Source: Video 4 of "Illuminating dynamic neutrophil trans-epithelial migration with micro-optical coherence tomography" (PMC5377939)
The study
The authors use micro-optical coherence tomography (µOCT, about 1 µm axial resolution) to film unlabelled human blood neutrophils in co-culture with a polarised monolayer of T84 human intestinal epithelial cells, and develop ways to quantify neutrophil migration over time.

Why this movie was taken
It is the basic 2D time-lapse of untreated neutrophils with the chemoattractant fMLP in the apical compartment. T84 cells grow on the underside of a porous (3 µm) Transwell filter, apical side down; neutrophils are added above, on the basolateral side. Single panel, vertical XZ cross-section. The filter appears as two bright lines with a darker gap; the epithelium lies just below it, with apical medium beneath. There is no dye: grey level is back-scattered and reflected light. The printed clock (hh:mm:ss) runs from 00:00:00 to 02:08:00, about 16 s per distinct frame (calculated); many file frames are repeats. Scale bar 50 µm. The temperature of this run is not stated.

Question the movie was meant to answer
How do neutrophils behave over time, above and below the filter and epithelium, when fMLP is on the apical side, and how are they arranged in space?

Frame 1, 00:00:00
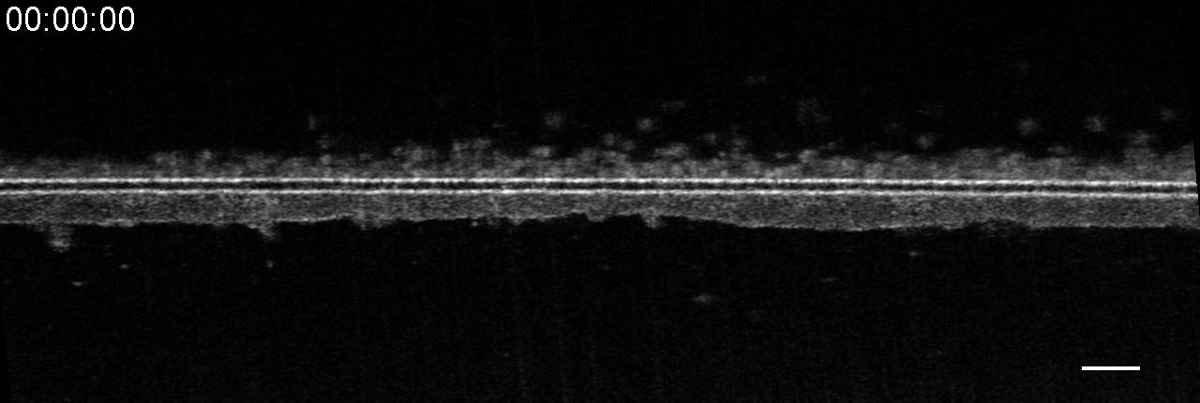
Human neutrophils are gathered on the basolateral side of an intestinal epithelium, facing a bacterial-type peptide signal that lies on the far side. T84 cells form a polarised sheet beneath the porous filter, about 25–30 µm thick here, with a continuous, mostly smooth apical edge, so the barrier looks intact at this resolution. Tight junctions normally seal such a sheet, yet fMLP can leak through to set up a gradient that neutrophils sense through formyl peptide receptors. In other work, they squeeze through the 3 µm pores, bind the epithelium through the integrin CD11b/CD18, and pass between cells, opening and resealing junctions.

Most neutrophils have already settled into a grainy layer a few cells deep on the filter, with single round cells still suspended above it; this layer could reflect sedimentation alone, without chemotaxis. The apical medium is nearly empty. A few small bodies hang from the apical surface and a few faint specks lie below, which may be early-crossing neutrophils, shed epithelial cells or debris; without a label, one frame cannot decide. The experiment will test when neutrophils emerge apically, how many do, and whether they cross evenly or at preferred sites.

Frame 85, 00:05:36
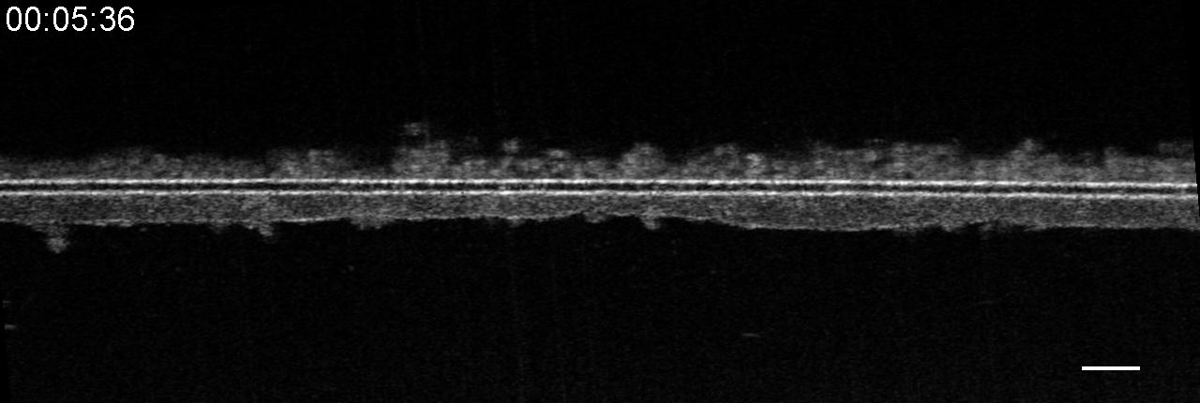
The neutrophils finish settling and then start to rearrange on the filter, but none has clearly crossed the epithelium. The last suspended cells are gone by about 00:02:40. Gravity alone explains that: an unattached neutrophil should sink a few micrometres per second, so this descent is not evidence of chemotaxis.

The settled layer then becomes less even, and by 00:05:36 neutrophils form separate mounds with lower stretches between them, the tallest rising nearly 50 µm above the filter. As little new cell rain is visible, the mounds probably reflect crawling and cell-to-cell adhesion, although cells moving through the imaging plane could contribute. Activated neutrophils elsewhere recruit one another with leukotriene B4; that is only a possibility here.

The epithelium keeps its thickness and apical outline. The small bodies hanging from it stay at the same sites, so they are more likely epithelial irregularities or attached debris than newly crossing neutrophils. Apical specks come and go without accumulating, suggesting drifting debris.

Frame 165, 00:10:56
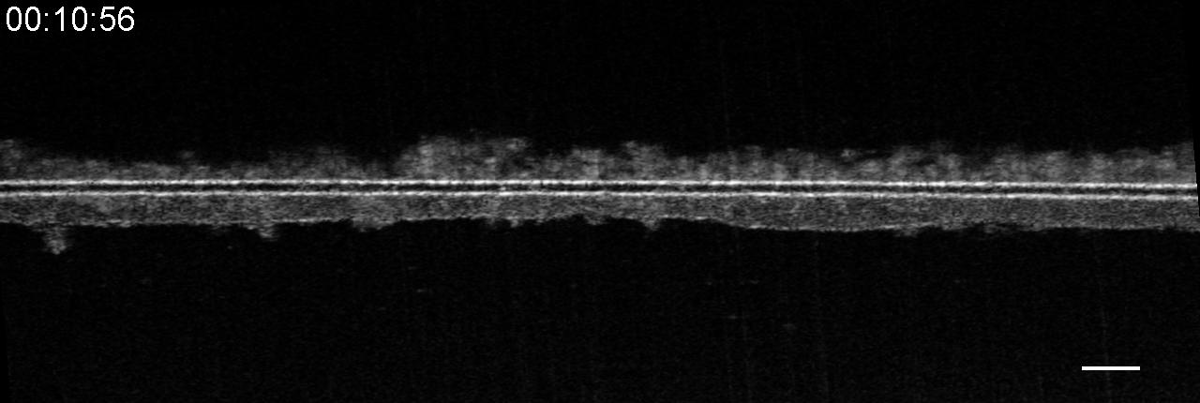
Neutrophils on the basolateral side are consolidating into broader, tighter clusters, still without a clear crossing. The tallest mound, about 50 µm wide at 00:05:36, takes in the loose cells at its top and joins lower neighbours by about 00:07:28, forming a plateau roughly 110 µm wide and 40 µm high that then persists. A smaller mound beside it rises and subsides within minutes, so cells are still exchanging places or moving through the imaging plane. Individual cells also become harder to distinguish, probably because they are packing together and changing shape as they adhere. With no new cells seen settling, this favours active aggregation over sedimentation, although whether fMLP or contact with the filter triggers it is unresolved.

The T84 sheet keeps its thickness and outline, and its apical bodies stay fixed. Transient apical specks still do not accumulate. Any neutrophils already in the pores or between epithelial cells cannot be identified here, so entry may precede visible emergence.

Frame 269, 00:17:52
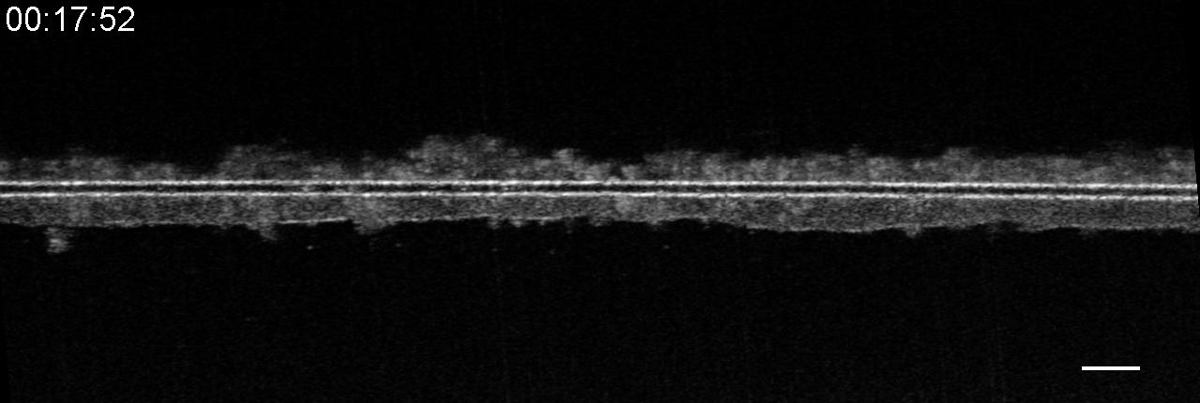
The first neutrophils are probably entering the epithelium, although none has clearly emerged apically. Within the T84 sheet, patches of stronger back-scatter develop at a few sites. The clearest begins just under the filter, is distinct by about 00:15:28, and spans much of the sheet's thickness by 00:17:52. Granule-rich neutrophils scatter light strongly, so small groups that have passed the pores and lodged between epithelial cells would explain it. Near this patch the basolateral layer thins almost to the filter, as expected if cells are draining through, though they may simply be crawling aside. Weaker shadowing beneath thinned layers could also brighten the epithelium, but another patch lies under a tall mound, so that cannot explain every site.

Basolateral clusters keep remodelling: the earlier plateau narrows to a dome roughly 80 µm wide, while another mound forms beside it from about 00:15:28. The apical outline remains continuous and its fixed bodies stay put, so the sheet shows no gross break. Apical specks still do not accumulate.

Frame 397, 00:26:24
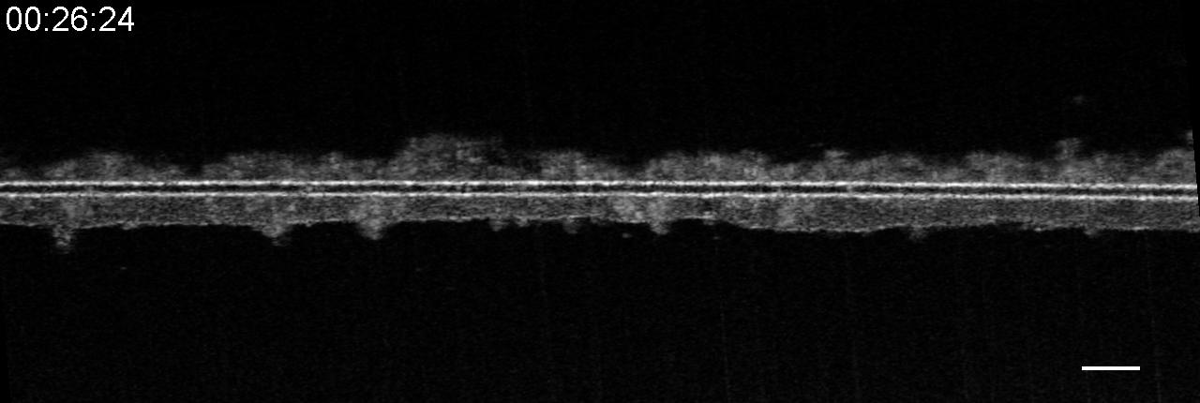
Neutrophils are probably now collecting within the epithelium at a few discrete sites, as the strongly scattering patches last for minutes and become better defined. Another patch is visible from about 00:19:12 and persists. By 00:26:24 several patches form columns that run from the filter to a small apical bulge. Beneath the clearest patch the bulge enlarges to roughly 10 µm, about one neutrophil's size, from around 00:22:08. Cells may be queuing there before exit, although the bulge could also be epithelium pushed outward.

This alignment weakens my earlier reading of the fixed apical bodies as mere irregularities or debris; some may mark crossing sites. Neutrophils elsewhere tend to follow one another through already loosened junctions, which could explain such hotspots.

The basolateral layer stays thin above the clearest patch while neighbouring mounds reshape, but cell loss through the pores cannot be measured here. The sheet keeps its thickness between sites. Brief specks beneath it still do not accumulate, so release into the apical medium remains unproven.

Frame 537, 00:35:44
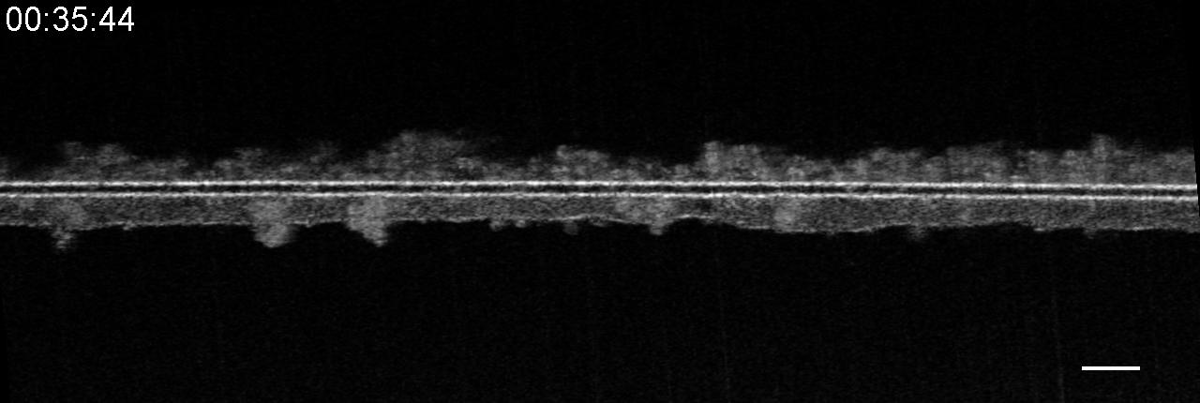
Neutrophils now appear to be building up at two neighbouring crossing sites, and some have probably reached the apical surface without letting go. At the site beside the tallest basolateral mound, the strongly scattering column widens from roughly 30 to 40 µm and its apical bulge deepens from about 15 to 20 µm, mostly after 00:32:32. The bulge at the second site turns from a faint tip into a dense, rounded body about 30 µm wide. Both are now larger than one neutrophil, so small groups fit better than single cells. Their outlines keep shifting, which favours motile cells over passively pushed-out epithelium.

From about 00:34:08 basolateral cells refill the thin stretch above the first column, which could feed it, although the flow through the pores is not visible. Most other sites enlarge little, so traffic is uneven, as expected if early crossers ease the way for followers. The sheet between sites is unchanged, and no cells accumulate free in the apical medium; adhesion to the apical membrane may be holding them.

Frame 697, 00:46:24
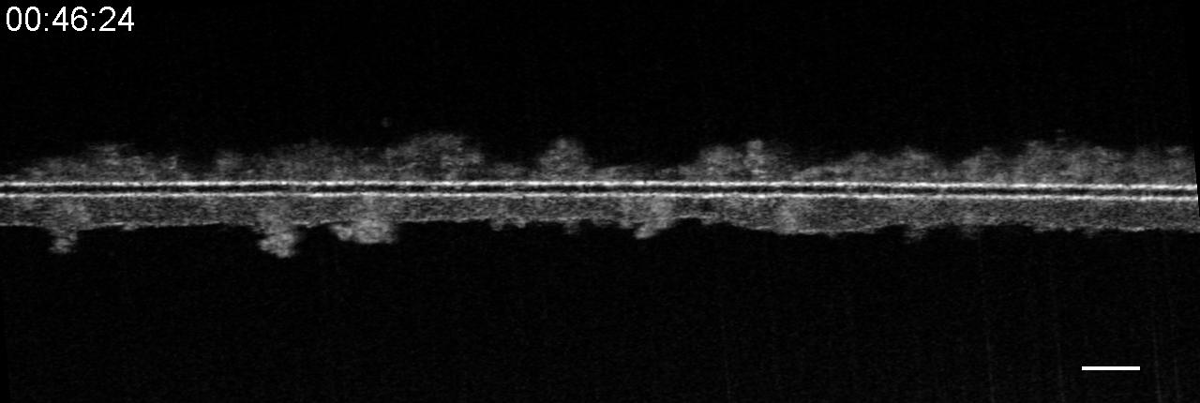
Neutrophils are probably emerging in groups at the two main crossing sites, mostly holding onto the apical surface or to one another, and one cell-sized body is now seen to let go. At the site beside the tallest basolateral mound, the tapered bulge becomes rounded by about 00:42:56, then broadens to roughly 55 µm by 00:46:24. By then it overhangs unaltered epithelium beyond its column, which suggests exited cells spreading or piling up rather than T84 cells being pushed outward. The second site's cluster extends from about 20 to 30 µm below the sheet, mostly in the last two minutes, and a third site enlarges modestly.

A body about 11 µm across appears just under the first site's cluster at 00:42:08 and can be followed sinking from about 20 to 145 µm below the sheet by 00:45:20, carried sideways by the medium. Its size fits one neutrophil, but at about 0.65 µm/s it sinks slowly for one, so a fragment or a less dense shed epithelial cell remains possible. It is the only such fall, so retention still outweighs release in this plane.

The columns persist and basolateral cells remain plentiful, consistent with continued supply. Between sites the epithelial outline stays continuous, so any disruption appears local.

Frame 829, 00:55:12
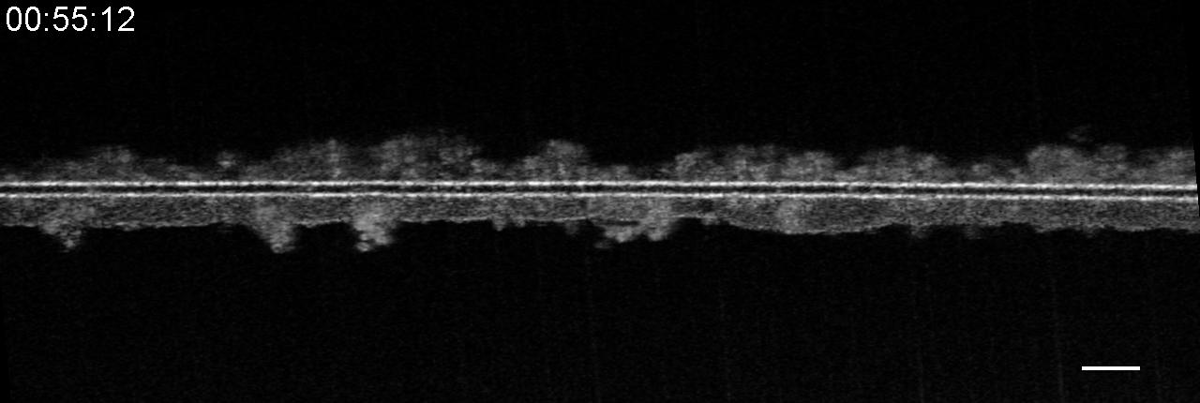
Neutrophils are probably still crossing in small groups, but the clusters under the epithelium are turning over rather than simply growing. At the site beside the tallest basolateral mound, rounded lobes about 10 µm across, single-neutrophil size, stand out by 00:48:00. The cluster then deepens slightly and narrows from roughly 55 to 40 µm by 00:55:12. Cells may be crawling over one another, leaving the imaging plane or detaching. One small body lies just below at 00:53:52, but at about half a neutrophil's width it could be a fragment or the edge of a cell. My earlier view that retention outweighs release is therefore less secure, since losses can go unseen in one plane.

Another site, beneath a thin basolateral stretch, becomes more active: its cluster broadens to about 65 µm, mainly after 00:50:40. This favours local recruitment along a newly eased path. Elsewhere the epithelium stays continuous, basolateral mounds persist, and no free cells accumulate apically.

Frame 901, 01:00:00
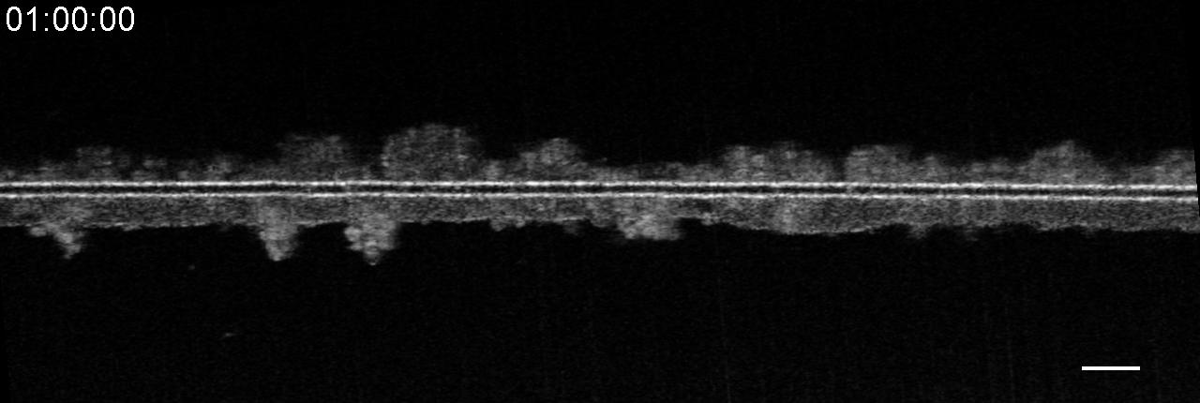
Neutrophils are still probably adding to the cluster beside the tallest basolateral mound. It reaches from roughly 25 to 35–40 µm below the sheet, mostly by 00:58:24, and broadens from about 35 to 45 µm by 01:00:00. Lobes of single-neutrophil size stand out along its flank at 00:58:24, then shift and merge back, which fits motile cells crawling over one another rather than a rigid bulge.

On the basolateral side, that mound rounds into a dome nearly 50 µm high and separates from its neighbour. The gap, emptied almost to the filter by 00:58:24, lies directly above this column. Cells there may have drained through the pores, pulled back into the contracting mounds, or left the plane; the link to cluster growth is suggestive only.

The broad site under the thin basolateral stretch becomes somewhat more compact. A few specks under 10 µm appear in the apical medium, but the best-followed ones move sideways beneath the sheet without measurably sinking, so drifting debris or small fragments fit better than released neutrophils. The epithelium between sites stays continuous.

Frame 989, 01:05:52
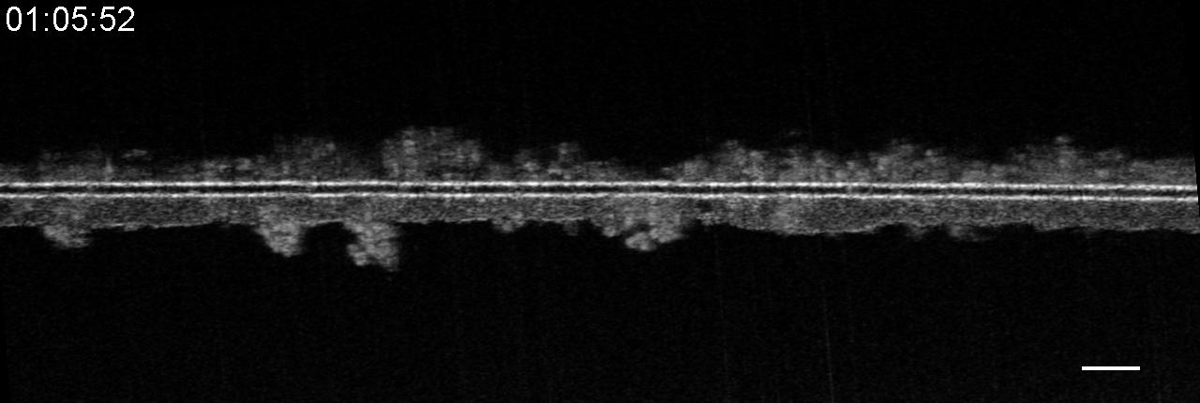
Neutrophils at the apical crossing sites are probably rearranging more than accumulating. The cluster beside the tallest basolateral mound pushes out a narrow tip, reaching from about 37 to 45 µm below the sheet by 01:04:00–01:04:48. By 01:05:52 the tip has become a blunt, two-lobed end, slightly shorter but still about 45 µm wide. Lobes of single-cell size shift within minutes while the whole stays anchored, which fits motile neutrophils clinging to one another, with only those at the top touching the epithelium. The scattering column above this cluster has meanwhile dimmed, since about 00:37, almost to its starting level, although the gap above it would shade it less; fewer neutrophils are probably in transit here now.

Other sites differ: the outermost cluster loses its tapered tip and becomes blunt, while the one under the thin basolateral stretch stays shallow and ragged until 01:04:48, then forms a dense body reaching about 25 µm. Fresh exit, crawling or movement into the plane could each explain that.

Basolaterally, the tallest mound persists but several smaller ones flatten, perhaps as cells disperse or move into pores. Apical specks are gone without replacement, so sustained release is not seen here. The epithelium between sites remains continuous.

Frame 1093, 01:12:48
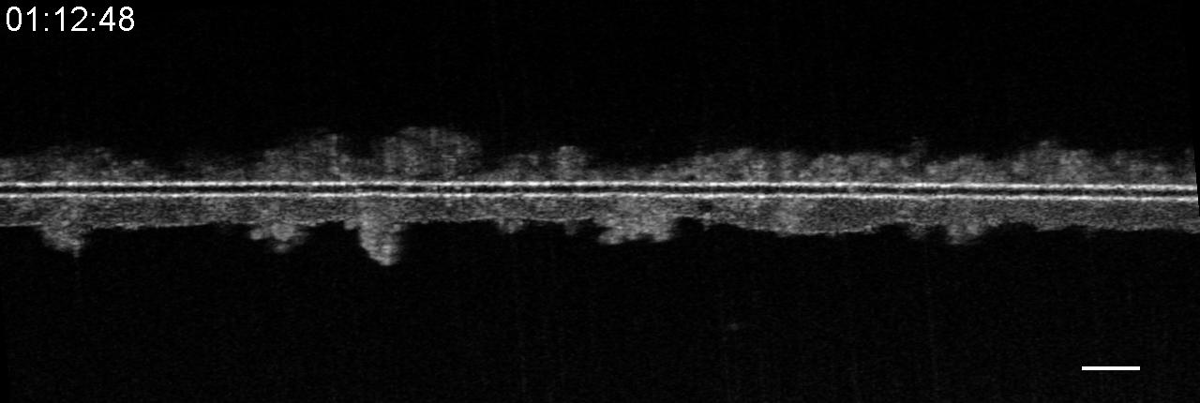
A cell-sized body is now seen leaving an apical cluster, while neutrophils elsewhere rearrange. At the site under the thin basolateral stretch, which flattens, a body roughly 12–15 µm across appears just below at 01:11:44 and sinks steadily from about 23 to 85 µm below the sheet by 01:12:48, drifting sideways. It falls at about 1 µm/s, well beyond the motion of drifting specks, although this is slow for a neutrophil.

Beside the tallest basolateral mound, lobes of single-neutrophil size line up into a tapering chain that lengthens from about 40 to 57 µm by 01:09:20. A terminal body roughly 10–12 µm across hangs almost separate until 01:10:24, holding its depth for nearly a minute, then dims in place, leaving a stump nearly 40 µm deep by 01:11:44. A free cell would have sunk, and none is seen below, so a tether and movement out of plane fit better than release.

The neighbouring cluster shrinks from about 30 to 22 µm deep and loosens into separate lobes; cells may be spreading along the apical membrane or leaving the plane. Basolateral mounds persist, so supply is not obviously exhausted, and the epithelium between sites remains continuous.

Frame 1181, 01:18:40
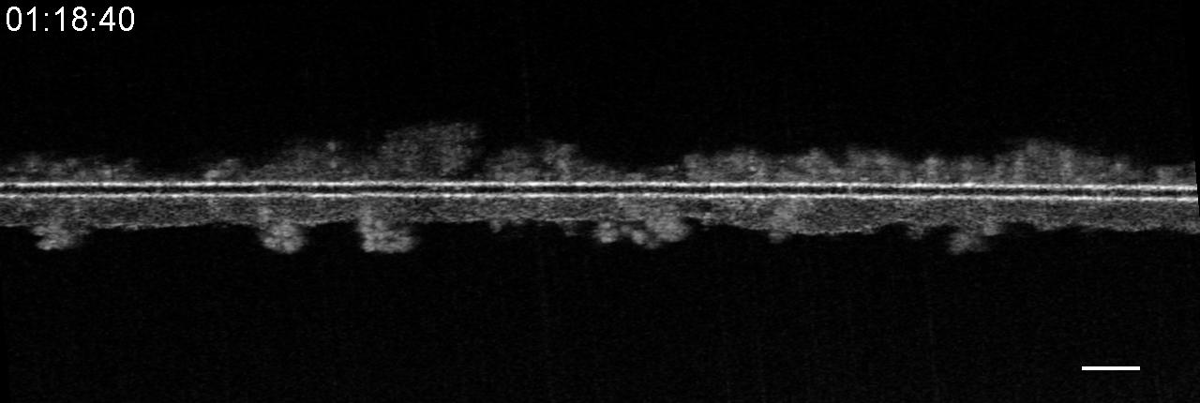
Neutrophils have now detached as a small group from the cluster beside the tallest basolateral mound. At 01:17:20 a faint lobe bulges from its lower flank. At 01:17:36 a diffuse body nearly 30 µm across lies about 85 µm below the sheet, and by 01:17:52 it has reached about 145 µm, falling at nearly 4 µm/s, before passing out of view. That rate fits a cluster of cells, since larger aggregates sink faster, and its position just downstream of the lobe makes this cluster the likely source.

Earlier, a single-cell-sized lobe projects from the tip at 01:14:40 and 01:15:44, then disappears by 01:16:48; no falling body accompanies it, so it was probably drawn in or left the plane. The cluster contracts from about 35 to 25 µm deep but broadens from roughly 30 to 45 µm, so spreading or crawling accounts for part of the shortening.

The site under the thin basolateral stretch changes from a compact block at 01:13:52 into distinct round lobes, probably as contacts loosen. Basolateral mounds persist and no general breach of the epithelium appears, so local supply may be replacing losses.

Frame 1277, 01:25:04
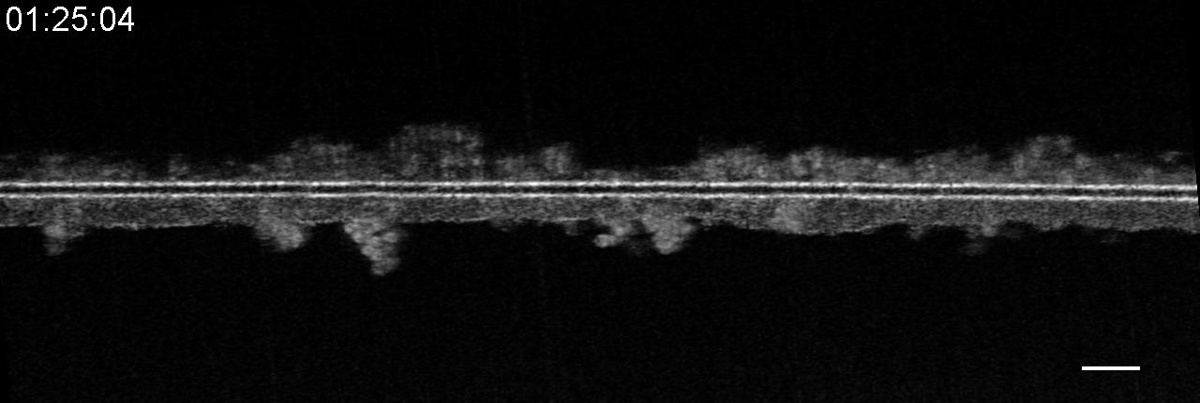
Neutrophils in the cluster beside the tallest basolateral mound are probably extending it again, so the earlier contraction did not end activity there. A side arm of cells reaches along beneath the epithelium, clearest at 01:20:48, then is drawn in. The cluster meanwhile deepens from about 25 to nearly 40 µm by 01:22:56 and reaches roughly 45 µm by 01:25:04, tapering to a tip about one or two cells wide. Crawling over neighbours explains this reshaping; newly crossed cells may add to it, but the cluster also narrows lower down, so growth in cell number is not shown.

The site under the thin basolateral stretch divides into two lobed groups and then loses cells. A faint body about 15–20 µm across lies about 48 µm below the sheet at 01:24:00 and reaches about 120 µm by 01:24:32, sinking at roughly 2.3 µm/s, as one neutrophil or a few would.

At the neighbouring cluster, a flattened body hangs almost separate at 01:20:48 and is gone by 01:21:52, but nothing falls beneath it, so an out-of-plane tether fits better than release. The outermost clusters shrink or fade. Sites therefore gain and lose cells independently, with basolateral mounds still present and the intervening epithelium continuous.

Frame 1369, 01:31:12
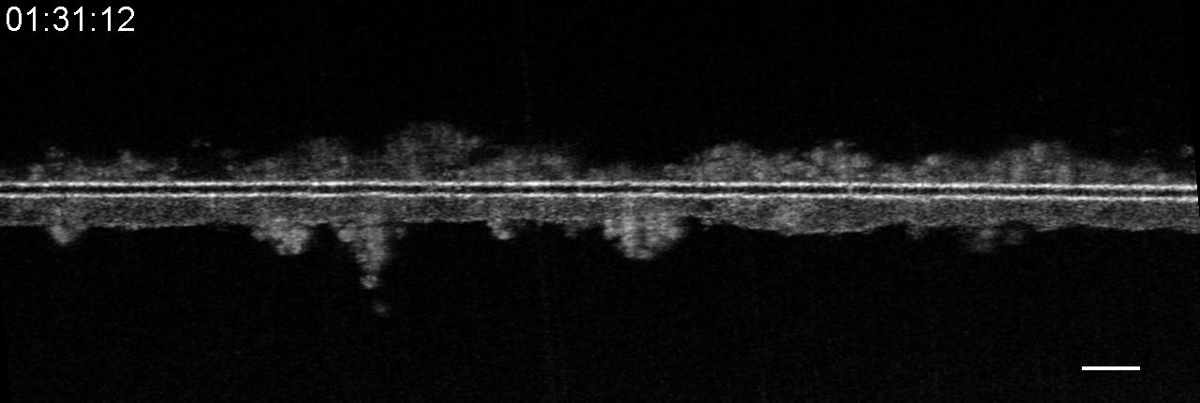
Neutrophils at the apical surface keep cycling between extension and collapse, and a small group has now broken free. Beside the tallest basolateral mound, the cluster stretches from about 45 to nearly 60 µm by 01:28:00. A faint lobe flanks its tip at 01:28:32; at 01:28:48 a diffuse body about 30 µm across lies over 100 µm below the sheet, and it has left the field by 01:29:04. Such a quick passage fits several cells falling together, probably from that tip.

The cluster shortens to under 40 µm by 01:30:08, then extends again to about 55 µm at 01:31:12. A faint body roughly 15 µm across now lies just beyond its tip, separated by a clear gap. A free neutrophil would sink past within seconds, so this one either let go moments earlier or is tethered out of plane.

Under the thin basolateral stretch, the two lobed groups close their gap by 01:30:08 and become one mass about 65 µm wide and nearly 30 µm deep. Cells regrouping through mutual adhesion could explain this, with or without new arrivals. Between these sites, a faint apical bump enlarges to single-neutrophil size, perhaps a minor crossing point. The intervening epithelium stays continuous.

